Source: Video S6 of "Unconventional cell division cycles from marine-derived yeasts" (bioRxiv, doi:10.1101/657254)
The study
The authors cultured fungi from marine samples around Woods Hole, Massachusetts, and filmed living isolates to describe how single cells and colonies grow and divide. Four black (melanized) yeasts were studied in detail.

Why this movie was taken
It is part of the description of Phaeotheca salicorniae, a black yeast isolated from plankton tows, which has both yeast cells and hyphae (filaments). It shows an unmodified isolate, with no drug treatment, at a later stage of colony growth, so the colony is already established at 00:00. Imaging is transmitted-light DIC with a 20x objective; there is no fluorescent marker, and grey levels do not report any molecule. Samples were filmed on agar pads. Left: overview of the colony with hyphae around it. Right: close-ups of the two boxed regions, upper box at top and lower box at bottom. One frame every 5 min; the printed clock (hours:minutes) runs from 00:00 to 16:50. Scale bars 10 µm.

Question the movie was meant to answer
What happens over time to the central colony and to the hyphae, including the shape, width and internal divisions, if any, of their cells?

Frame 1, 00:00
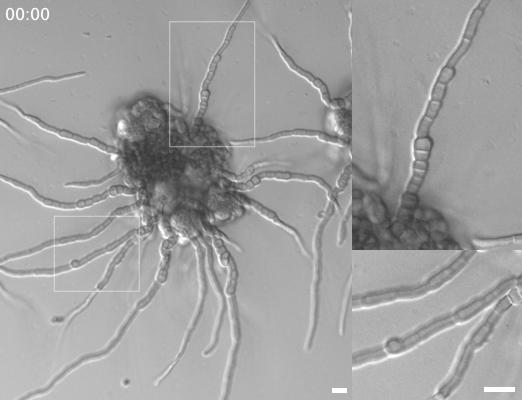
*Phaeotheca salicorniae* is a black yeast that grows in two linked forms: a compact cluster of rounded cells and hyphae that radiate onto the surrounding agar. In filamentous fungi generally, a hypha lengthens at its tip, where vesicles deliver new membrane and wall, and septa divide the tube behind into compartments. Older compartments usually keep their width. In some black fungi, however, they swell and divide again, sometimes in more than one plane. The movie tests which of these happens here, and whether the cluster itself keeps growing.

At 00:00 the colony is well established. The central mass, roughly 85 by 95 µm, is several cells deep, and small rounded cells can be made out at its edge. Its darkness probably combines melanized walls with thickness, which DIC cannot separate. More than a dozen hyphae, about 4 µm wide, surround it, most of them smooth and slender toward their tips.

The hyphae already differ along their length. In the upper boxed hypha, compartments beside the colony are short and slightly bulged, with closely spaced cross-walls, while those farther out are longer and narrower. This suggests that older segments subdivide and widen behind the tip. The lower boxed hyphae look like more even tubes with fewer visible septa, although they are slightly out of focus, and one bears a small round cell, possibly a bud or young branch.

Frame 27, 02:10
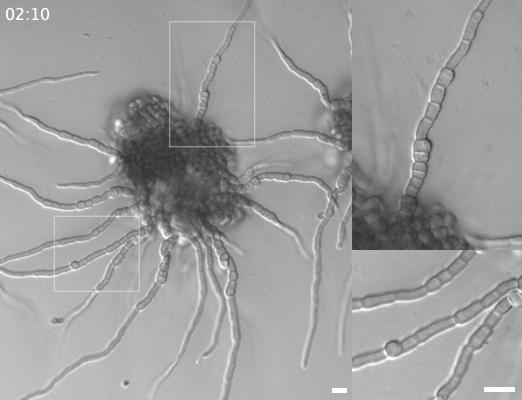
The hyphae are growing mainly at their tips in this interval, while the older tube behind them hardly changes. The lower-right tip advanced about 11 µm and another at the right edge about 14 µm, or roughly 5–6 µm per hour, a slow pace for a filamentous fungus. A third tip, on a hypha that enters from outside the view and points toward the agar just above the colony, advanced about 9 µm, so it is approaching the colony rather than leaving it. The short hypha left of the colony gained only about 5 µm.

The lower boxed hyphae now show clear cross-walls and slight constrictions, but most of these walls came into view within the first 35–60 min as the focus sharpened, in places where they could be faintly traced at the start. No new septum is demonstrated there, and the middle hypha widened hardly at all, from about 3.9 to 4.0 µm. These compartments are therefore probably between divisions. The septa seen so far run mostly across the hypha. The round cell on the middle hypha has enlarged only slightly and has not elongated into a branch.

The central colony is expanding. Its margin beside the upper boxed hypha has advanced a few micrometres, and more rounded cells are visible there, probably through division and swelling, although a focus change also makes them easier to see.

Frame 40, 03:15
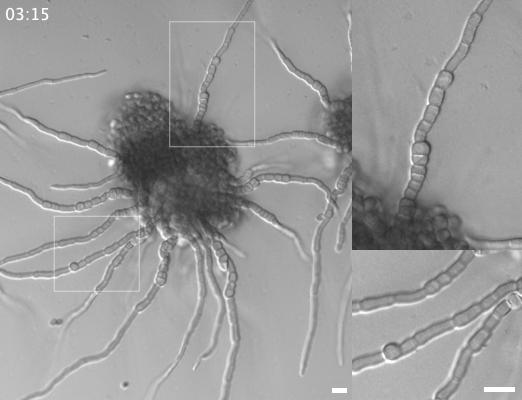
The hyphae keep extending, and the first division behind a tip can now be followed. The tip approaching the colony's upper end advanced about 6 µm in 65 min, while the short left hypha and two lower hyphae gained about 4 µm each, so polarized wall building continues at the apices.

In the upper boxed hypha, the long compartment just beyond the swollen one gained a new cross-wall at about 02:45. Because the walls on either side stayed in place, this is subdivision of an existing cell rather than growth by elongation. In the swollen region itself, an oblique line appeared at about 02:25–02:45 just below the distinct cross-wall and has persisted. It could be a septum built at a tilt, which would put division in a second plane, but a tilted view of a wall would look similar. The lower boxed hyphae keep their segmented form, without a new round of septation. The round cell on the middle hypha is still nearly spherical and only marginally larger, so it is not behaving like an outgrowing branch.

Rounded cells bulge more distinctly from the colony margin beside the upper hypha, consistent with continued swelling and division, although changing focus contributes elsewhere on the cluster.

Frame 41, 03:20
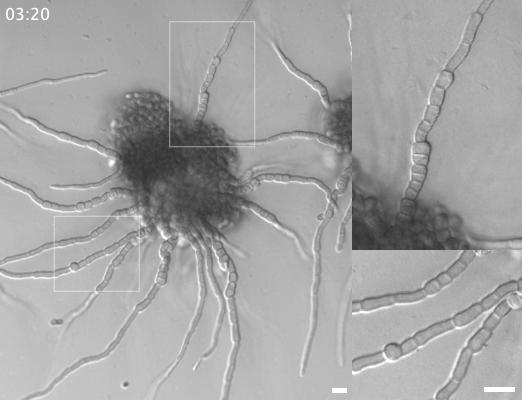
The colony did not visibly change in these five minutes. At the 4–6 µm per hour measured earlier, a tip should add at most about 0.5 µm, and the free tips, including the one approaching the colony's upper end, sit essentially where they were. Growth has probably not paused; the interval is just too short to resolve it.

The compartments behind the tips keep the same number, width and order in both boxed regions. Some cross-walls in the lower hyphae and some rounded cells at the colony margin look sharper, but a small focus shift explains this better than new septa, since whole stretches of hypha change together. The round cell on the middle hypha is still spherical and has not grown out. The oblique line below the cross-wall of the swollen region in the upper hypha is unchanged, so division in a second plane remains possible but unproven.

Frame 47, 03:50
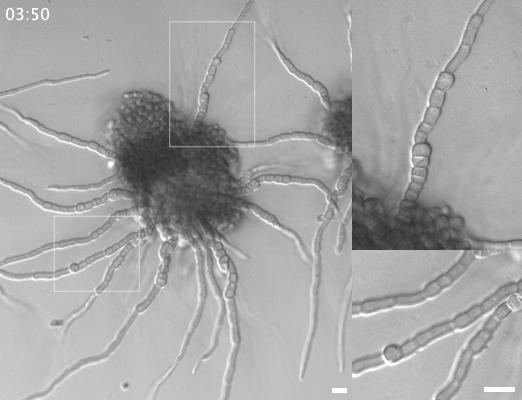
Two cells of the middle lower hypha are starting to divide while the hyphal tips keep extending. Between about 03:20 and 03:50, a faint new cross-wall began to appear near the midpoint of the longest compartment and of its neighbour toward the colony. They divide almost together, which suggests that compartments of similar age or size reach division at the same time. The walls on either side did not move apart, so existing cells are being halved without lengthening. The new lines are faint because the lower box is slightly out of focus, which also dims the older walls.

Several free tips, including the one near the colony's upper end, the short left hypha and the lower-right hypha, advanced about 2–3 µm. That is close to the earlier rate, so the stillness at 03:20 was only a short interval, not a pause in apical wall building.

In the upper hypha, the oblique line below the cross-wall of the swollen region is clearer. It could be a septum, which would mean the division plane can tilt away from strictly transverse, but a tilted view of an existing wall would look similar. The round cell on the middle hypha remains spherical, with no outgrowth yet.

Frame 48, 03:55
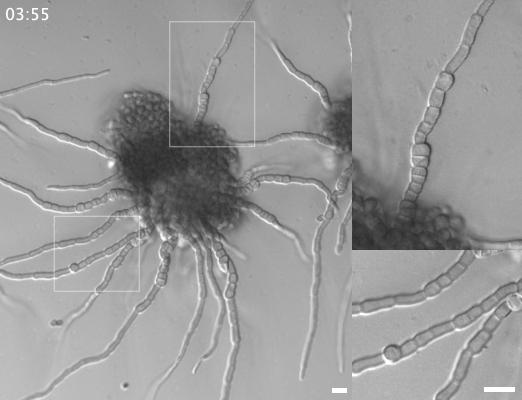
The two new cross-walls in the middle lower hypha are now distinct, so both compartments have been partitioned. Each wall lies near the middle of its mother cell, and the older walls around it have not shifted. This is septation of mature cells well behind any tip. Sharper focus since 03:50 helps reveal the new walls, but their sites were blank at 03:15, when older walls nearby were clear, so focus alone cannot explain them.

The tips made no measurable advance, as expected when they add only about 0.4 µm in five minutes. The older cross-walls of the lower hyphae, faint at 03:50, are distinct again in the same places; septa do not dissolve and rebuild this quickly, so focus drift explains their fading. The round cell is still spherical.

In the upper hypha, the oblique line beneath the cross-wall of the swollen region persists despite the focus change. That modestly favours a real oblique septum, formed around 02:25–02:45, over a passing optical effect, although a transverse wall seen at a tilt is still possible.

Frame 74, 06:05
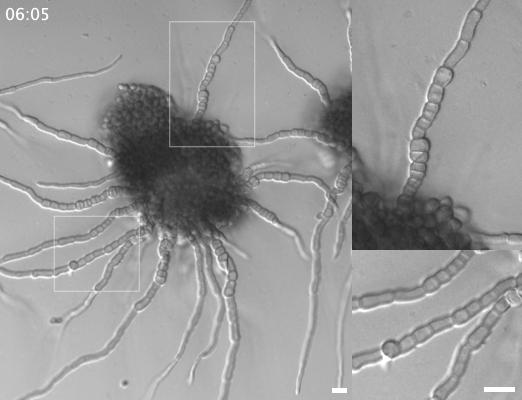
The colony is thickening as its hyphae extend and a first round of septation spreads through their older segments. Free tips advanced about 7–12 µm in 130 min, or roughly 3–5 µm per hour. The tip near the colony's upper end curved away from the mass as it grew, so its site of wall building has reoriented.

In the upper boxed hypha, two more compartments gained mid-cell cross-walls, at about 05:20 and 06:00, each farther from the colony than the last. Cells nearer the colony are older, so septation seems to follow cell age. The uppermost lower hypha added a wall near its colony end at about 04:30–05:00, and the middle hypha widened from about 4.2 to 4.7 µm, so side walls bulge as cells divide. The oblique line in the swollen region has outlasted several focus changes, strengthening the case for an oblique septum.

A new outgrowth is emerging beside the round cell of the middle hypha. A short stub appeared at about 05:00–05:20 on the hypha's flank there and is about 3 µm long by 06:05. It is probably a young branch.

The colony's upper lobe spread about 4–5 µm, and rounded cells gradually pushed out beside the upper hypha, one with a pale, thin outline. Division and swelling probably drive this. The darker centre fits a thicker mass, added melanin or defocus.

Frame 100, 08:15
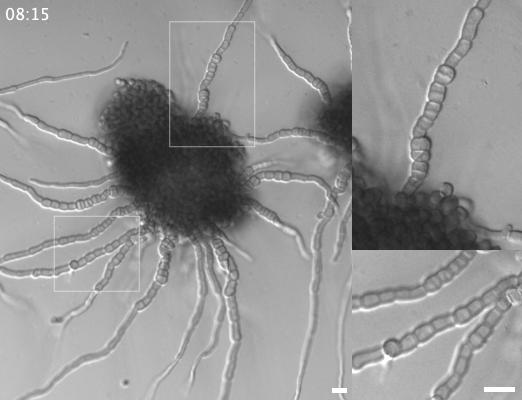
Septation is sweeping outward along the hyphae while their tips keep extending. In the upper hypha, the widest rounded compartment farther out and the one beyond it both gained cross-walls at about 07:20–07:30, after the nearer compartments had divided. The uppermost lower hypha, a long even tube until now, gained about four walls between 07:00 and 07:50, and the third lower hypha probably two near 06:15. Older walls stay in place, so each cell is being cut roughly in half. In the swollen region near the colony, the oblique line has become a pair of lines meeting at an angle, which strengthens the case for division in more than one plane.

The outgrowth beside the round cell has lengthened to about 7–8 µm and blurs toward its end, so it is probably a branch growing out of the focal plane.

Apical growth is uneven: the curved tip above the colony gained about 10 µm and turned further from its original course, while the short left hypha gained about 5–6 µm and began to bend away from the hypha it runs beside.

At the colony margin, a rounded cell protruded and, by about 08:00–08:15, showed an internal boundary. Budding, division or release of a daughter from its mother wall could explain this. A small bump also formed on the hypha leaving the colony nearby, probably a bud or young branch.

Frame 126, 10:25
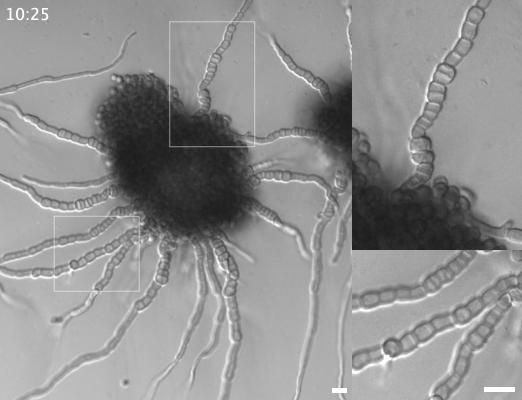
The colony is swelling outward as its tips keep extending, and the expanding mass is probably now pushing on the hyphae it gave rise to. The curved tip above the colony gained about 8 µm in 130 min and swung partly back toward its old direction, while the short left hypha gained about 5 µm and ran alongside its neighbour. The upper lobe spread about 3–5 µm, and rounded cells gradually entered the upper box from that side, consistent with continuing division and swelling.

At the base of the upper hypha, the compartments tilted and the chain kinked while notches between them deepened. Pressure from the colony, growth within the chain, or both could bend it. The angled lines are now harder to see, perhaps because the chain has turned, so multiplanar division remains likely but unproven.

Beside the protruding marginal cell a second, smaller rounded outline appeared at about 08:40–09:00, probably a daughter or a neighbour coming into view, and both were then crowded by the advancing margin. The bump on the nearby hypha lengthened into a tapered outgrowth, favouring a young branch over a round bud.

The lower hyphae mostly paused after their first round of septation; only the third gained a probable new wall, near 08:45, while widths crept up. The branch beside the round cell reached about 9 µm and blurred further, so it is probably leaving the focal plane.

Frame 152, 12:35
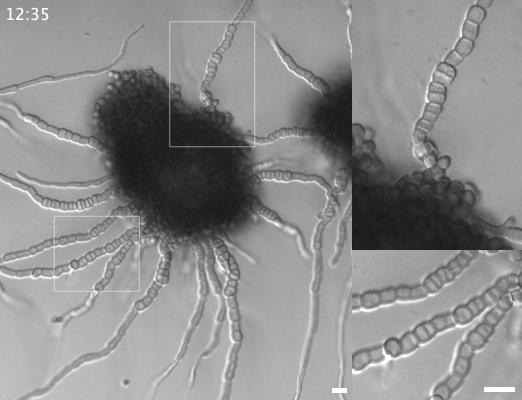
The base of the upper hypha is breaking down from a stack of compartments into a cluster of rounded cells, the clearest sign yet that hyphal cells can return to a yeast-like form. The swollen basal compartments were still stacked at 10:45. By 11:10 angled internal boundaries appeared and a cell bulged from one side; it rounded up by about 11:50 and then stood out as a sphere roughly 4 µm wide, touching the chain. This strongly favours division in more than one plane, followed by cells separating. *Phaeotheca* is classed as an endoconidial black yeast genus (PMC10914880), meaning that daughters form inside a mother wall. That probably happens here, though wall rupture is not resolved and budding remains possible. Earlier kinking may therefore partly reflect this rearrangement, not just colony pressure.

The middle lower hypha has entered a second round of septation. Four of its compartments gained cross-walls between about 11:20 and 12:10, including the two daughters of the longest cell that divided near 03:50. This puts the division cycle of such cells at roughly eight hours, and neighbours again divide close together.

Elsewhere, the curved tip gained about 7 µm and the short left hypha 5 µm, while the upper lobe spread 2–3 µm. The branch beside the round cell has blurred out of focus, and the tapered outgrowth barely changed.

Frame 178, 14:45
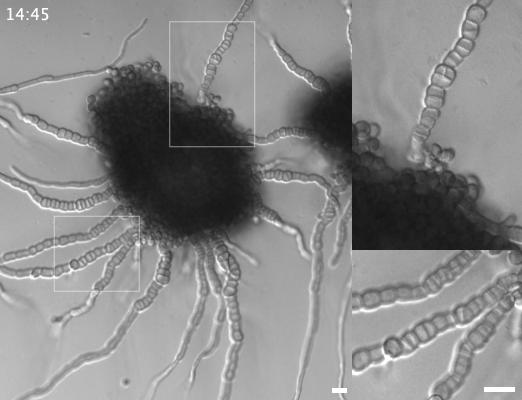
The basal compartments of the upper hypha continue converting into loose, yeast-like cells. They began to come apart around 12:55–13:20, and by about 13:40 at least five small rounded cells lay in a loose bunch between the chain and the colony. After that they mostly shifted position. Several are smaller than the compartments they came from, and the bunch formed quickly, which fits cells partitioned internally and then freed when the mother wall gave way. No empty wall is visible there, however, so budding or simple separation could contribute.

Farther out, the widest compartment supplies clearer evidence for multiplanar division: a lengthwise line appeared by 12:55 and now crosses its transverse wall, making a cross. This compartment is probably at the stage that precedes break-up.

The second round of septation continues in the lower hyphae. In the middle one, the compartment beside the round cell gained a wall at about 12:50 that looked slanted by 13:15–13:40, and another near 13:40 is also tilted. The third hypha gained about three walls near 13:20. Multiplanar division is therefore probably not confined to the upper hypha.

The upper lobe spread roughly 5–6 µm, faster than before, and its margin became looser, so cells may be separating there too. It has now reached the shaft of the curved hypha, well behind its tip. Two tips, the curved one and the short left one, each gained about 5–6 µm.

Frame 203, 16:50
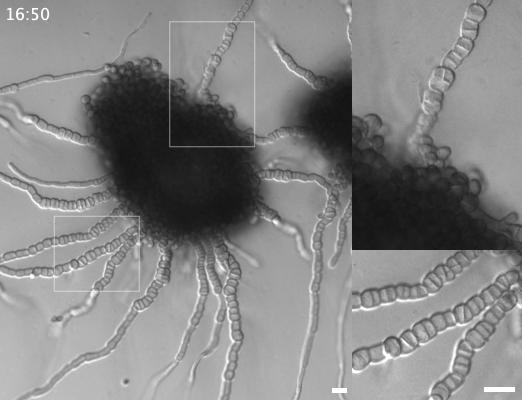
Older hyphal cells now stand as chains of short, wide, repeatedly partitioned units, and tilted walls are plain in the lower hyphae too. The diagonal wall beside the round cell in the middle lower hypha is sharp from about 14:55 and persists to the end, as does a second tilted wall farther toward the colony. Slanted walls also stand out in the widened part of the hypha above. Focus sharpened at about 14:50, so other walls that seem to appear at once around 15:00 were probably formed earlier. The branch beside the round cell remains only a blurred trace below the hypha.

In the upper hypha, the compartment with crossed walls stays intact and in line, so partitioning can precede any break-up by hours. By about 16:15 the compartment on its colony side shows curved or oblique internal lines, probably the same partitioning. A thin strand stands off that compartment's flank; it could be shed outer wall, but nothing identifies it. The freed cells stay bunched at the hypha's base while the advancing margin crowds them, so the colony is probably absorbing former hyphal cells as well as dividing its own. Its upper lobe spread about 3 µm.

The curved tip gained about 4 µm and the short left hypha about 3 µm. Filament extension thus continues, more slowly, while older segments subdivide and, at one base, become yeast-like.

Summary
*Phaeotheca salicorniae* lengthens its hyphae at the tip, then remodels the older hypha behind it. Two tracked tips advanced throughout, at about 2.5–5.5 µm per hour early and 1–2 µm per hour at the end. Behind the tips, even tubes swelled slowly from about 3.8 to 5.5 µm while their older walls stayed in place, so cells subdivided without lengthening. New transverse septa cut compartments roughly in half, in a first round at about 02:45–08:45. A second round began near 11:20 and ran past 14:00. In the middle lower hypha the rounds lay about eight to ten hours apart.

Some division planes tilted. An oblique line appeared in the upper hypha by 02:45, crossed walls by 12:55 and a slanted wall in a lower hypha by about 13:40. At the base of the upper hypha, compartments became loose, round cells between about 11:10 and 13:40. A branch probably also grew beside the round cell of the middle hypha from about 05:00, then left the focal plane.

Meanwhile the colony grew from roughly 85 × 95 to 115 × 125 µm, darkened and became fringed with round cells. Division and swelling probably drive this, with thickness and melanin both possibly adding darkness.

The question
The central mass expands, thickens and comes to overlie hyphal bases, while hyphae extend at their tips. Older hyphal cells become shorter, wider and rounder as septa accumulate, first across the hypha, then obliquely or lengthwise in some cells. The movie answers clearly for shape, width and repeated septation: compare 03:15, 03:55, 08:15, 12:35 and 16:50 in the lower box. The first frames there are defocused and hide septa that already exist. Multiplanar division is well supported (upper box after 12:55, lower box at 16:50), though DIC at one focus leaves some walls uncertain. Conversion to yeast-like cells is shown clearly at one base only. The mechanism, whether release from a mother wall, budding or separation, remains unresolved, as do divisions inside the opaque colony.

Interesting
1. The hypha entering from the left first headed toward the colony's upper end, then turned away (about 03:00–08:15) and later ran obliquely outward. The short left hypha also bent away from its neighbour after about 07:00. Tips may avoid a secreted signal or depleted nutrients. Confidence is low to moderate, from two tips. Test: track many tips beside live colonies, killed colonies and nutrient gradients.

2. One hypha right of the colony barely advanced for 17 hours, its tip lying close to another hypha, while other tips grew. Proximity or contact may arrest tips. The stall is fairly certain, the cause a guess. Test: image membrane and wall dyes at tips that do and do not meet neighbours.

3. In the upper hypha, first-round septa appeared in order away from the colony, at about 02:45, 05:20, 06:00, 07:20–07:30 (two) and 08:30, covering about 33 µm. That is near 6 µm per hour, close to tip growth speed, as expected if each compartment divides at a fixed age. A signal spreading from the colony would also fit. The order is quite certain in this hypha, less regular in others. Test: sever hyphae from the colony and follow septa and nuclei with wall and DNA dyes.

